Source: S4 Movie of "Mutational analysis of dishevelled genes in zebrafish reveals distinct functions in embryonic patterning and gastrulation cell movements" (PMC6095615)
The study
The authors make zebrafish mutants lacking different combinations of maternal (egg-supplied) and zygotic (embryo-made) Dishevelled proteins, which relay Wnt/ß-catenin and Wnt/planar cell polarity signals, and examine embryonic patterning and gastrulation movements.

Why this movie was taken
It is one of four recordings of lateral cells during dorsal convergence (wild type, zygotic trilobite/vangl2, Zdvl2;MZdvl3a, and this one). This embryo is MZdvl2;MZdvl3a: it lacks both maternal and zygotic Dvl2 and Dvl3a. Single panel, live differential interference contrast, no fluorescent marker. Recording was at 90% epiboly, with the embryo in low-melting agarose. The notochord lies toward the right side, so the horizontal axis is mediolateral. Coloured dots mark ten randomly selected cells and coloured lines trace their paths; colours only tell tracks apart, and some are used twice. The methods give one image every 30 s for 60 min, but the file has 53 frames, so the interval between movie frames is uncertain. No clock or scale bar is printed.

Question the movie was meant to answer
How do lateral cells move relative to the notochord in an embryo without maternal and zygotic Dvl2 and Dvl3a, in path shape and direction?

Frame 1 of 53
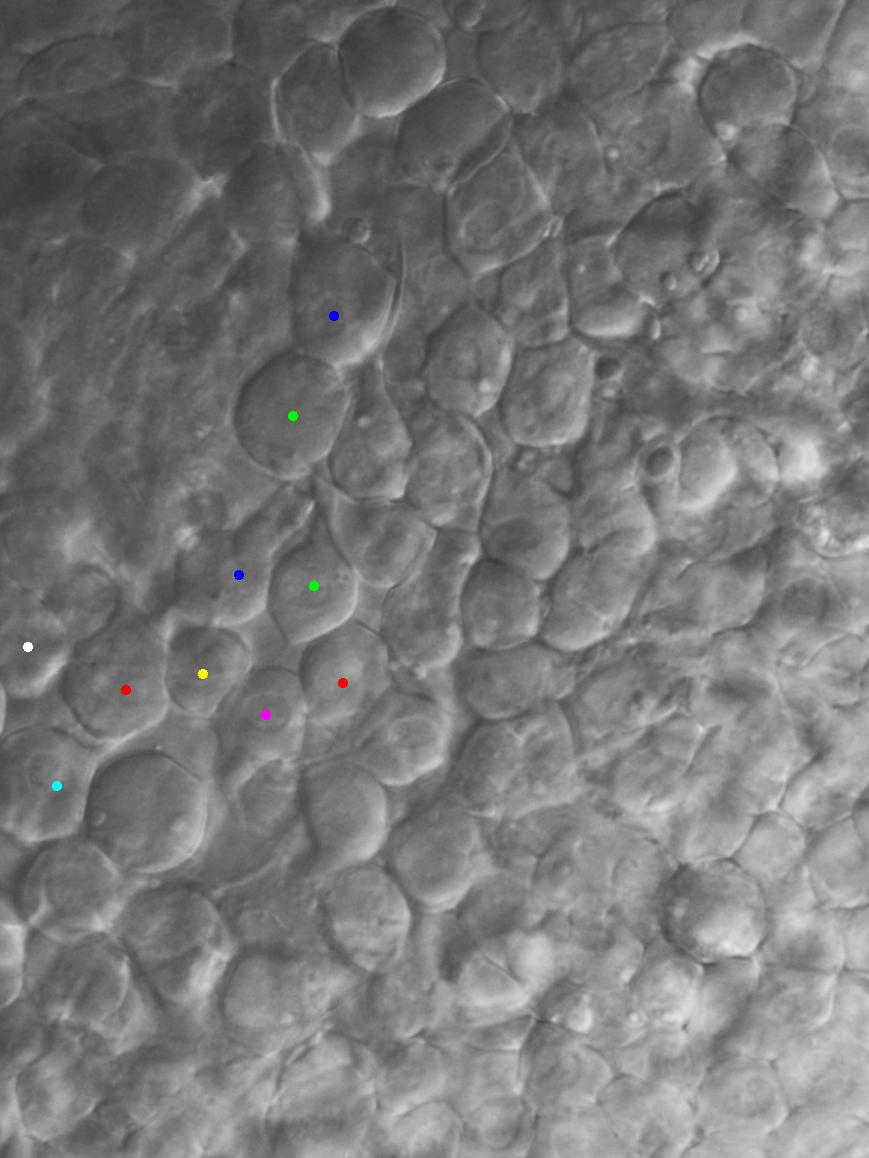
These are lateral cells, probably mostly mesoderm, in a zebrafish gastrula at 90% epiboly, when wild-type lateral cells migrate dorsally toward the notochord, here to the right. In other work, these cells move first as loose individuals and then, nearer the midline, pack together, elongate mediolaterally and take straighter paths. Wnt/planar cell polarity signalling supports this: Frizzled and Vangl2 are membrane components of the polarity machinery, with Dishevelled as a cytoplasmic partner [PMC8937233] that relays the signal to Rho-family GTPases and actomyosin, which orient protrusions and cell shape. Dvl2 and Dvl3a make up about 98% of the early Dishevelled transcripts. Embryos without either still specify dorsal fates, but lose trunk and posterior structures and Wnt/ß-catenin targets [PMC7554312], so altered patterning could contribute to any defect. The test is whether the cells can still head dorsally, and how directly.

At the start, the cells are separate and mostly rounded or polygonal, with smooth outlines, visible nuclei in several, and only an occasional tapered end. They lie loosely on the lateral side, with gaps between them, and pack more tightly toward the notochord. Few are clearly stretched along the mediolateral axis, which fits weak polarity, though loosely packed wild-type lateral cells can also be round. The ten marked cells all lie in the looser lateral region and have no tracks yet, so direction and persistence remain unknown.

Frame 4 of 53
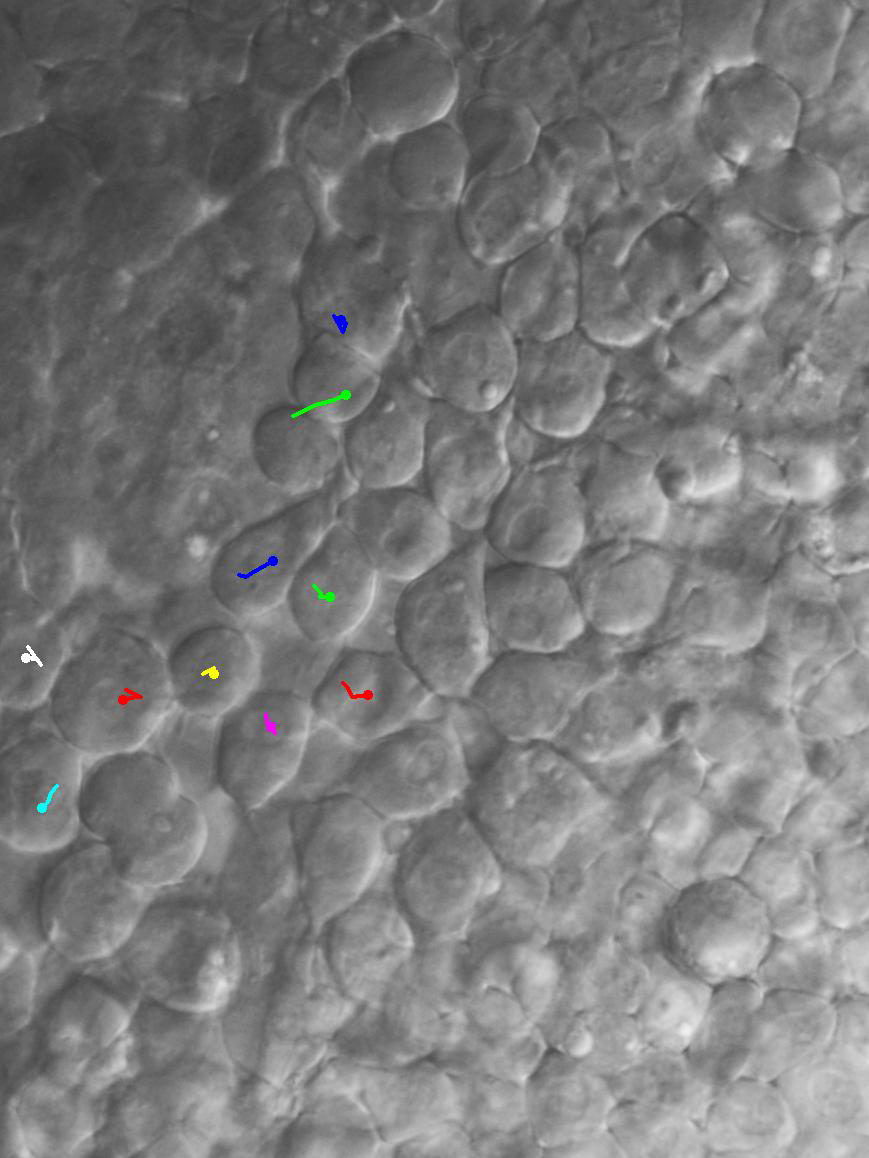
The lateral cells are making small, poorly coordinated steps, and some are dividing. The longest track, on the upper lateral side, is largely cytokinesis: a large round cell lengthens, pinches and splits into two daughters, and the track follows the one nearer the notochord. Its medial displacement is therefore not clean evidence of dorsal migration. A large unmarked round cell among the lateral marked cells is now furrowing too. Some of the roundness I linked to weak polarity was thus mitotic rounding.

Among the other marked cells, three nearer the notochord drift medially by a fraction of a cell diameter, one tapering toward the midline. Two farther lateral cells step medially and then reverse, and another moves away from the notochord. Motility clearly persists without Dvl2 and Dvl3a; poorly oriented protrusions could explain the scatter, but jostling and the short interval leave persistence unsettled.

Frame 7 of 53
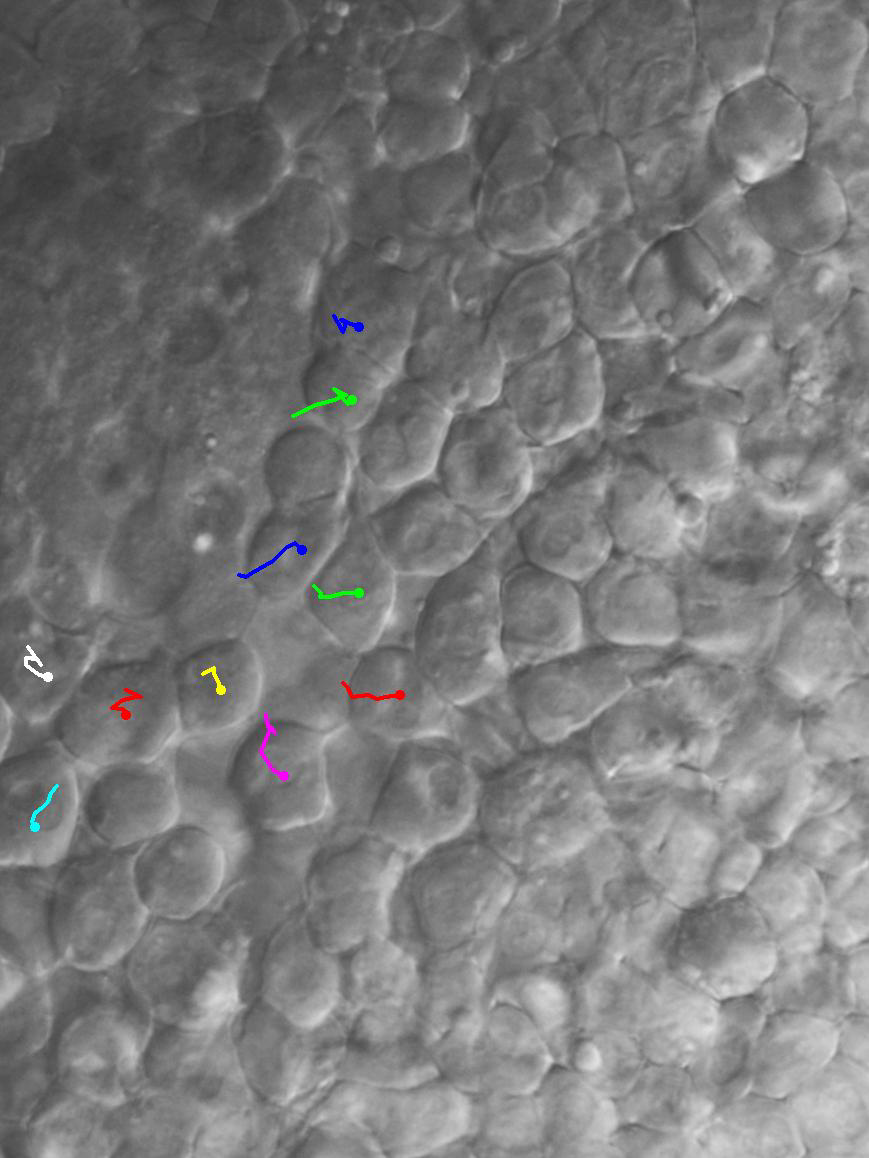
Medial movement is now more sustained in the cells closer to the notochord, while the lower and far lateral cells stay erratic. Three marked cells at the medial edge of the loose region each advance about a third of a cell diameter, more than several unmarked cells nearer the midline, so they are probably not just carried by a shared shift. Some dorsal guidance therefore seems to persist without Dvl2 and Dvl3a. Just behind them, one cell makes the longest move of all, about half a cell diameter almost entirely along the anteroposterior axis. Farther out, one cell turns medially, two also move mainly along the anteroposterior axis, and one keeps inching away from the notochord. Unmarked cells share some of that anteroposterior shift, so tissue flow or embryo drift may contribute, but the half-diameter move is well beyond it.

The post-cytokinetic daughter has nearly stalled, which supports attributing its early jump to division. The furrowing unmarked cell has separated into two round daughters. Gaps open as marked neighbours part, suggesting loose adhesion. Closer to the notochord, one unmarked cell elongates and tapers medially, so mediolateral polarization is not wholly lost.

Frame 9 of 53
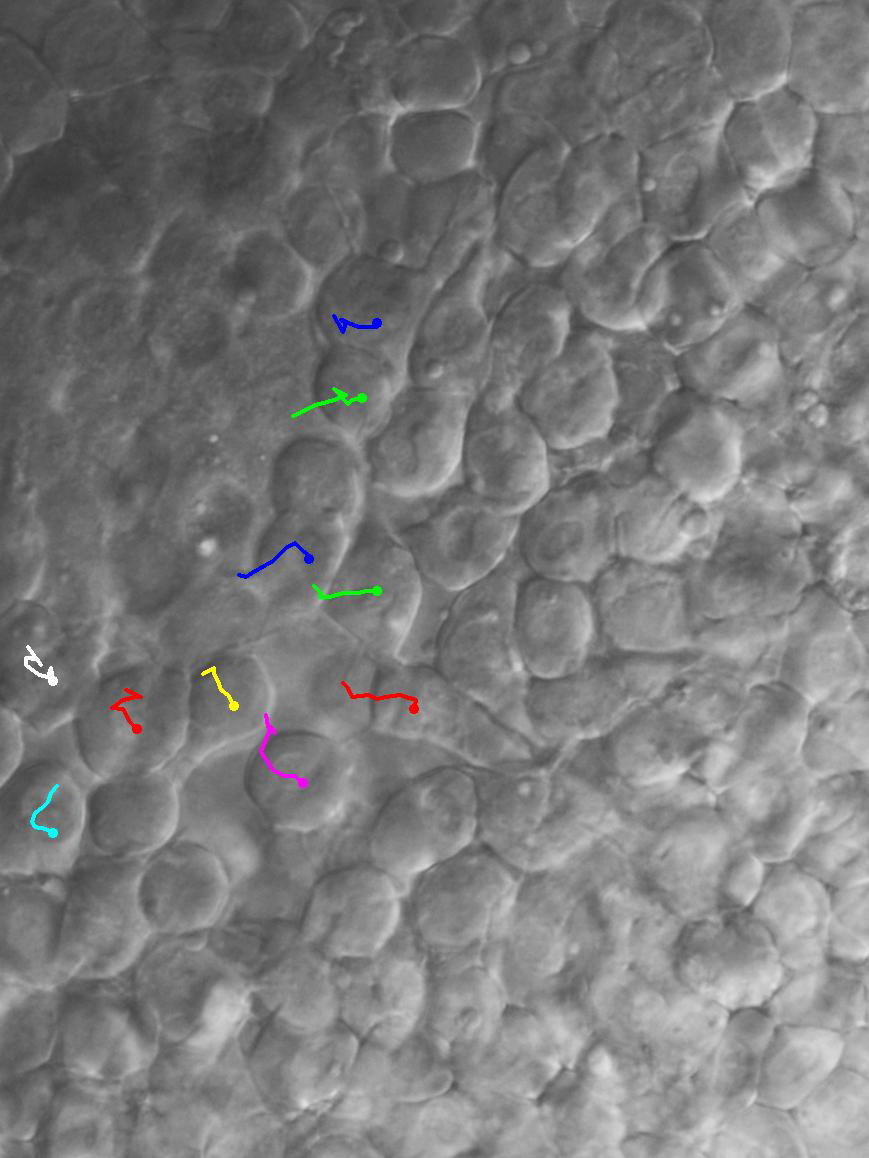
Directional bias toward the notochord now reaches the far lateral cells: all ten marked cells end nearer the midline than two frames ago, including the one that had been backing away. Not all of this is active migration. Many cells, marked and unmarked, also shift together along the anteroposterior axis, with some shared medial movement, so tissue flow or embryo drift probably contributes. Still, one round unmarked lateral cell hardly moves medially, so marked neighbours that advance are probably adding some motility of their own.

The most medial marked cell gives the clearest sign of polarity. Rounded before, it now appears to taper into a long process pointing obliquely toward the notochord, although its tracked body gains no medial ground in the last step. It can therefore probably build an oriented protrusion without Dvl2 and Dvl3a, but extension has not yet become traction. Farther up, an unmarked cell is stretched mostly along the anteroposterior axis, so elongation occurs without consistent mediolateral alignment.

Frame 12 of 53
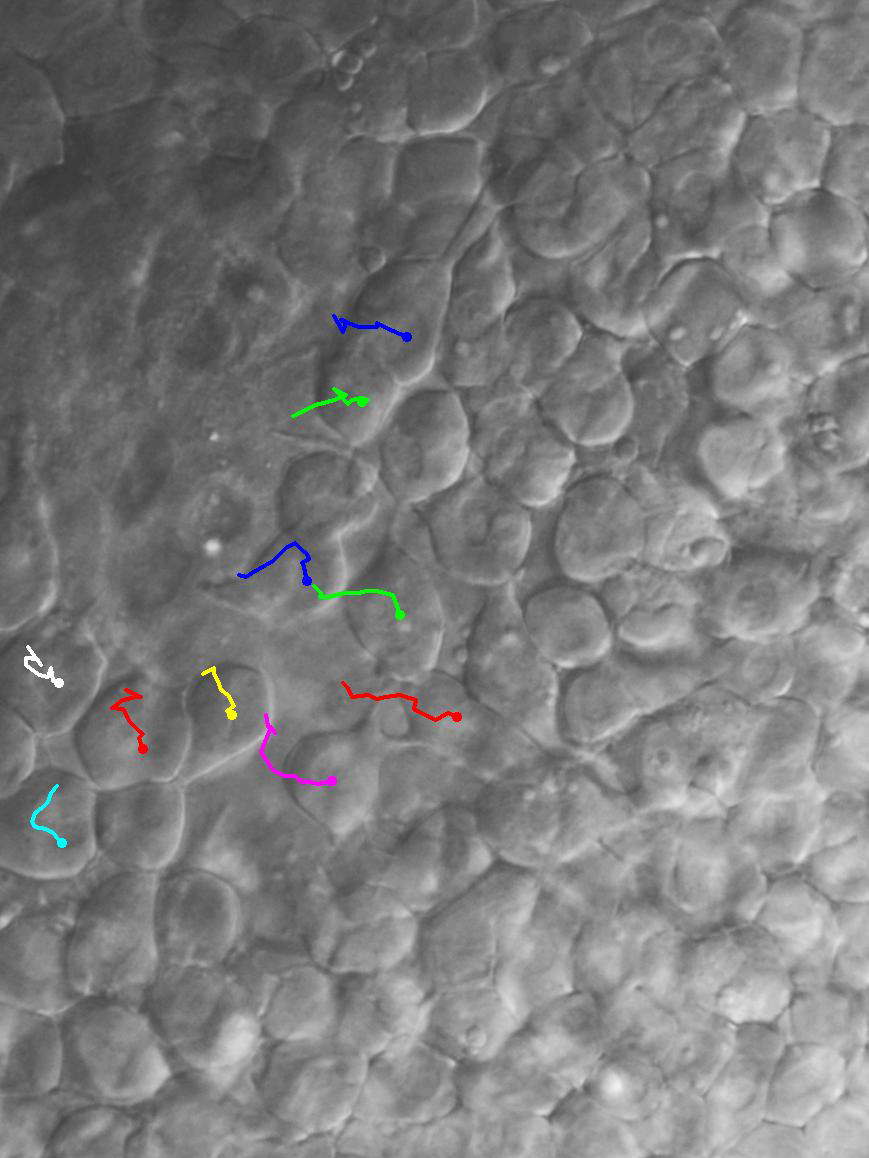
Medial and far lateral cells now part ways: the marked cells nearer the notochord keep converging, while most farther out drop back to almost no medial gain. The most medial marked cell advances nearly half a cell diameter, roughly twice as far as its elongated unmarked neighbour, so the process it extended earlier is now probably gripping and pulling the body forward. Some unmarked cells still closer to the midline move about as far, however, so tissue flow contributes.

Polarity remains inconsistent. The upper leading cell has sharpened into a taper pointing obliquely and largely along the anteroposterior axis, yet its body moves mainly medially. Another leading cell changes from round to angular as it advances, widening the gap behind it. The post-cytokinetic daughter makes no net gain. Without Dvl2 and Dvl3a, cells can thus still make protrusions and move dorsally, but probably coordinate protrusion with direction poorly; the shared anteroposterior shift bends several paths too, so crookedness is not all cell-autonomous.

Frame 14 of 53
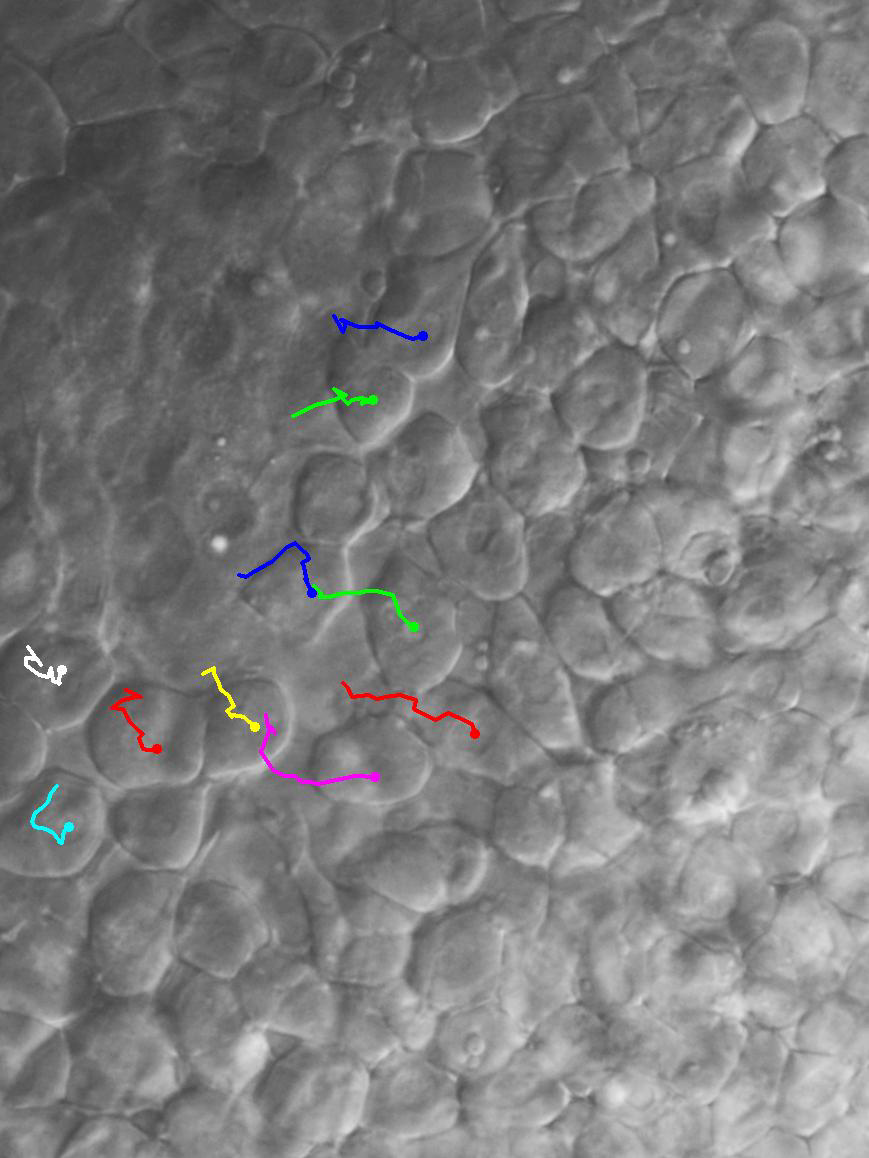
One lateral cell now surges toward the notochord while changing shape: the lowest of the marked medial group loses its tapered end, rounds, then becomes oval along the mediolateral axis. It advances nearly half a cell diameter, well beyond its neighbours, so it is probably migrating actively. Without Dvl2 and Dvl3a, a cell can still align and move dorsally, at least briefly.

All ten marked cells gain some medial ground, but the most medial one moves obliquely about as far as unmarked cells nearer the midline, so tissue flow could explain its step. The two farthest lateral cells instead shift the opposite way along the anteroposterior axis. Uniform embryo drift therefore cannot explain all the bends; local flow or independent motility must contribute.

Nearer the notochord, one unmarked wedge-shaped cell narrows and a formerly round neighbour becomes angular, both longer anteroposteriorly as they press together. Packing is thus reshaping cells without consistent mediolateral alignment, which fits weak planar polarity but could also reflect crowding.

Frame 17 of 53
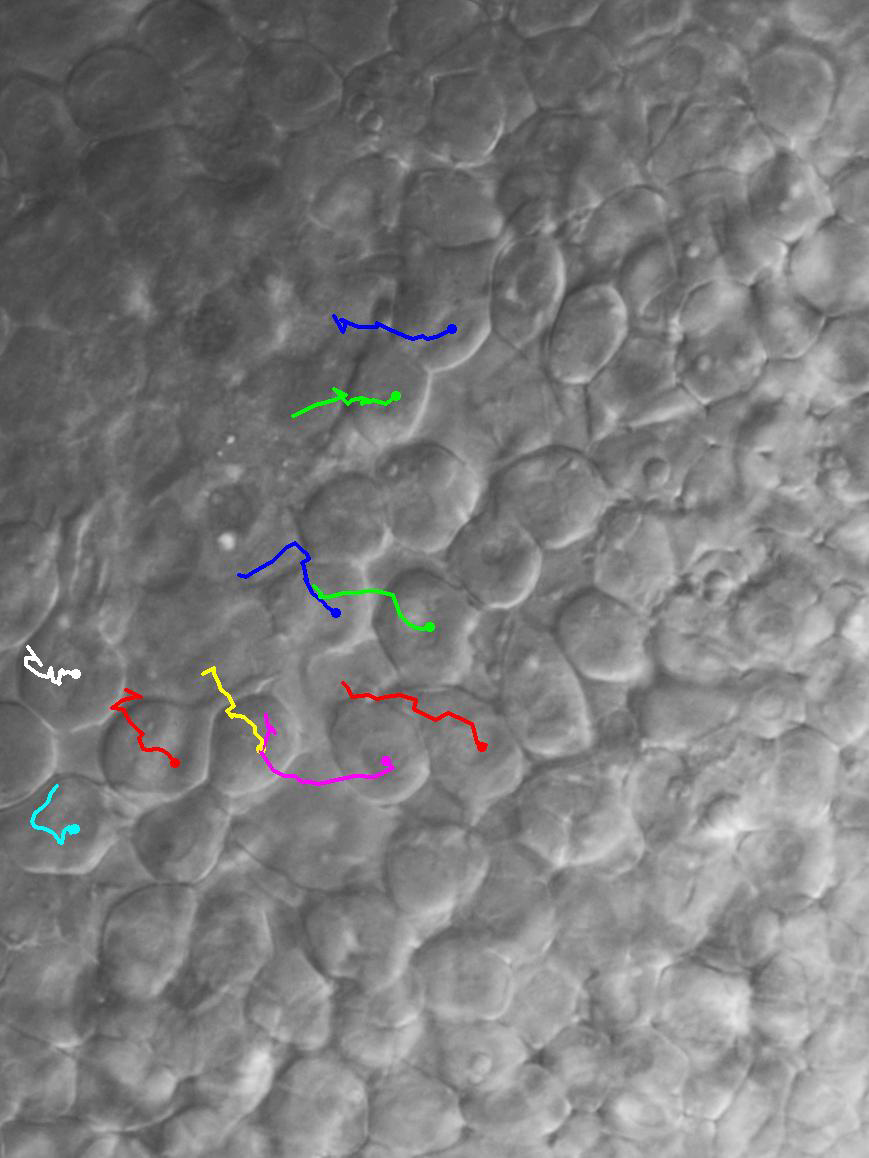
The lateral cells keep drifting toward the notochord, but the lead passes to different cells, so directed bursts are short-lived. The cell that surged last time loses its mediolateral oval shape, rounds up, turns along the anteroposterior axis and slips back slightly in the final step. Its leading neighbour slows too and becomes blunt as the two bodies press together, so contact may be limiting their progress, or their polarity may have lapsed. Meanwhile, the two uppermost marked cells take steadier medial steps of roughly a quarter of a cell diameter.

That advance is not necessarily active: an unmarked cell closer to the midline moves at least as far while changing from round to wedge-shaped. Another just below it shifts mainly the other way along the anteroposterior axis and broadens mediolaterally, opening space behind the upper group. Local flow and neighbour rearrangement thus probably shape many paths. Dorsal movement persists without Dvl2 and Dvl3a, but alignment, where it appears, is not reliably maintained.

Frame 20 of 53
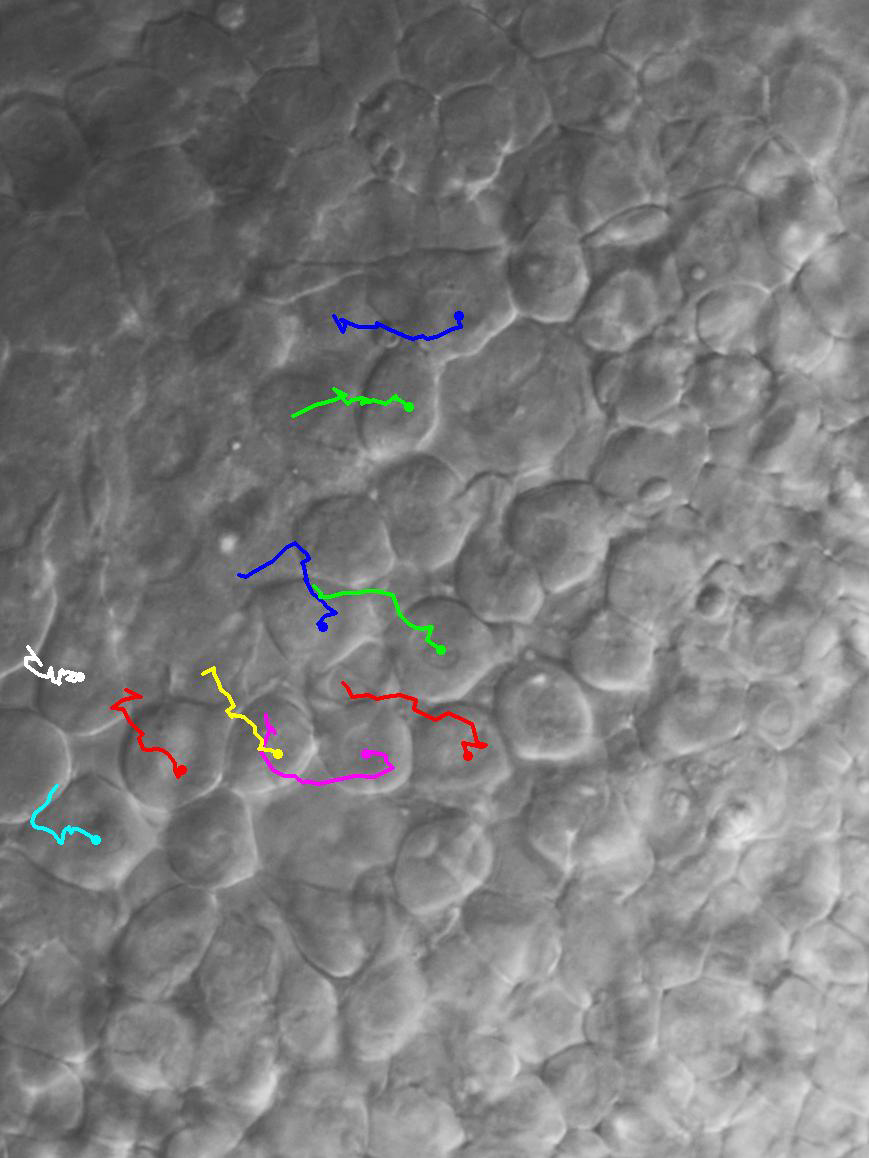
Dorsal progress now breaks down among several leading cells while some farther lateral cells keep coming, so the marked group compacts rather than advancing together. The lowest medial pair backs away from the notochord by roughly a fifth of a cell diameter, and the more lateral cell of the middle pair reverses by a similar amount. Behind them, two lateral cells move medially about as far. The post-cytokinetic daughter also keeps a small medial gain. An unmarked cell just ahead of the retreating pair does not retreat with them but changes from an anteroposteriorly elongated wedge to nearly round, so whole-embryo drift cannot explain the reversal. Lost polarity or pushing by neighbours probably can, which extends the earlier suspicion of contact-limited progress.

The uppermost marked cell broadens mediolaterally and its blunt medial end reaches forward, yet its marked body moves mostly anteroposteriorly. Without Dvl2 and Dvl3a, shape and travel again appear poorly coupled. A large, pale cell now fills the space beside this upper pair; it may have spread there, or entered the focal plane.

